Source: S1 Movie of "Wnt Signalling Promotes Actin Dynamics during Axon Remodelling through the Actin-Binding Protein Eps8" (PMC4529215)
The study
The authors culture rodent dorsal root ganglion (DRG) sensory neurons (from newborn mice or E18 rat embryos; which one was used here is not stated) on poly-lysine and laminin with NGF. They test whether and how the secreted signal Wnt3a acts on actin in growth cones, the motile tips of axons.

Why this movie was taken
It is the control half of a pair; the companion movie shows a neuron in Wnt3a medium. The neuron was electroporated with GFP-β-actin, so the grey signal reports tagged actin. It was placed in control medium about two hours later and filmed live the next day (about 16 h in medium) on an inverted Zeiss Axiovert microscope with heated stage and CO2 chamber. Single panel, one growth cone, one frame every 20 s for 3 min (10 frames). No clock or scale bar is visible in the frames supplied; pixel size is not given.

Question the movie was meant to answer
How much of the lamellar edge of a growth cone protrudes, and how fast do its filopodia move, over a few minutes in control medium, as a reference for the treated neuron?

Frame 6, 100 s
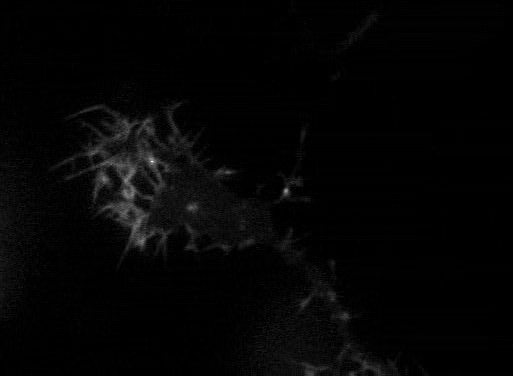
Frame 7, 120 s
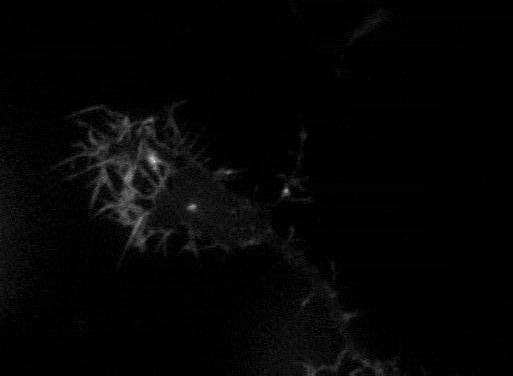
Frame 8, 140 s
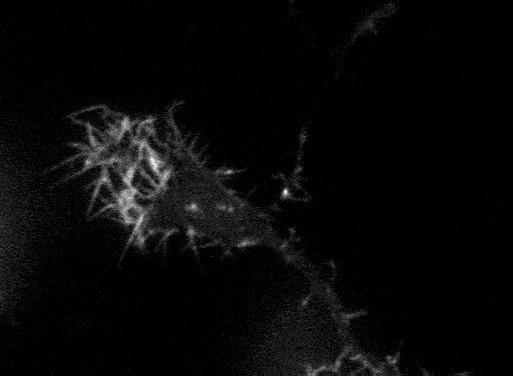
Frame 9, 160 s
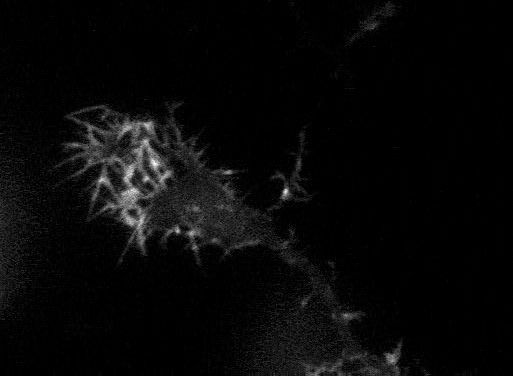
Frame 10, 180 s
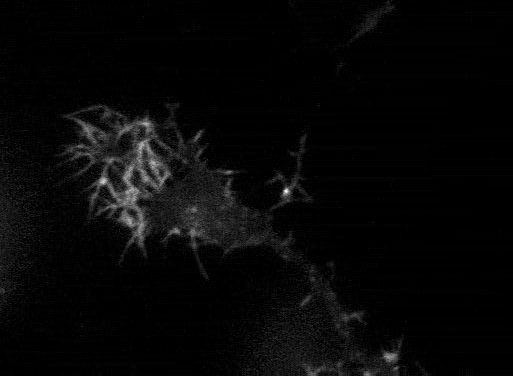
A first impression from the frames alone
A splayed actin foot precedes dense filling of a pre-existing faint filopodium with little tip extension. Frames: a splayed foot at 100 s lies at the base of a faint line already present. The foot narrows by 140 s, beaded actin occupies the inner shaft at 160 s, and dense actin runs along the shaft at 180 s while the tip moves only slightly. Known: filopodial actin is normally added at the tip and flows rearward. Inference: a base-to-tip rise is unusual if it reflects transport or recruitment of filaments from the foot. Side-on bundle recruitment, or the shaft settling into focus, are alternatives.

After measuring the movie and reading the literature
Dense actin grows outward along a faint filopodium
At the side of one nerve growth cone, a burst of actin at the cell edge was followed by a dense actin strand that spread from base to tip along a thin, faint process that was already there and ended up hardly longer.

What cannot be tested comes first: without a membrane label, photobleaching or faster frames, these data cannot say whether the dense actin lies inside the old process or on top of it, nor where its filaments came from. What follows rests on one event in one growth cone.

The first reader's description holds. A thin faint process leaves the flank of the growth cone from the first frame; at mid-length it stands 4 to 13 standard deviations above null paths in frames 1-4. It fades until 80 s. At 100 s a splayed actin foot appears at its base, a five-fold rise relative to the central domain, while the edge bar to the right changes little and the filopodium to the left fades. Two faint fibres had left this spot and the foot has an arm on each, so it resembles a small veil between them. By 140 s it has narrowed. Dense actin ends at 27, 31, 30, 38 and 54 px along the shaft at 100-180 s: a stall, then two outward steps. At 140 and 160 s the faint line is still visible ahead of it. The dense bundle ends where the faint line ended in frames 1-2, but the last few pixels are lost in noise in frames 5-9, so the tip may have gone and regrown.

Drift, duplicates, display rescaling and general focus change do not explain it, and the faint line was as narrow as the dense one. Only 1 of 3 faint flank fibres filled: a second gained actin to half its length and lost it, a third brightened mainly near its base. The Wnt3a movie holds one messier, partial parallel.

The mechanism need not be unusual. A new bundle with its barbed ends leading would give this order by ordinary tip assembly if it grew in or along an older process. Its speed, 0.025-0.04 um/s with an inferred scale, brackets the paper's 0.031 um/s for filopodia in this movie. Transport from the foot is not singled out by anything measured.

The paper does not report it in the passages read or in Figs 1-3. The nearest known result is actin invading tubes pulled from DRG axons from the base; refilling of actin-poor filopodia is known in melanoma cells. What remains new is only the natural growth-cone setting, seen once. A membrane label with actin every 1-2 s, plus shaft photobleaching, would separate refilling, overlay and transport.

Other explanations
1. A separate new filopodium lies on or beside the faint fibre within the optical width (about 0.25 um). Fits the pixels equally; centre lines agree to about 1 px, and the tip being undetected in frames 5-7 favours it slightly. 0.22.
2. Transport, sliding or recruitment of filaments from the foot (first reader). Foot falls from 1.27 to 0.73 while the shaft fills, but rises again at 160 s; loss here and gain there does not show transfer. 0.08.
3. Shaft settles into focus or bends to the glass. Against: widths, steady sharpness, foot first. Progressive base-to-tip settling cannot be excluded without a membrane label. 0.06.
4. Display scaling or noise. Against: holds under two normalisers, SNR 28-74 in the filled shaft. 0.02.
5. Sideways merging of a neighbouring bundle. The nearest one, the left flank filopodium, fades over the same period (0.82 to 0.11), but no bundle is seen crossing over. 0.02.

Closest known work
NEAREST: PMC13578904 (passages read): in tethers pulled from chick DRG axons, actin-GFP or LifeAct invades from the base and grows to the tip, without significant retrograde flow during regrowth. Same: neuron type, label, base-to-tip front in a fixed-length tube. Differs: tubes pulled from axon shafts by optical trap.
PMC2682576 (passages read): actin withdraws from I-BAR-induced filopodia of B16F1 cells and can repopulate them, including at distal tips of remaining actin; polymerization in a stationary filopodium in 2.2%. Differs: melanoma, overexpressed I-BAR.
PMC5651867 (passages read): actin gathers at the base before filopodium initiation. Differs: myosin X overexpression, no old tube.
PMC4167701 (passages read): lamellipodium advances along an existing filopodium shaft in fibroblasts. Differs: no thin bundle filling.
LEFT AS NEW: only the setting, a natural process on an unmanipulated DRG growth cone, seen once.

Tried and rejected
The first-crossing front failed at thresholds 0.4-0.5 because the profile dips at the foot; replaced by the last point above threshold, which showed the stall and withdrew the earlier description of a steady 80 s advance. First S2 normaliser box was poorly placed, replaced by an axonal swelling. The earlier statement that neighbours stay flat is narrowed to the edge bar. Foot-to-shaft transfer is not claimed. Searches did not return the classic filopodium-tip assembly paper, so tip addition rests on established knowledge.

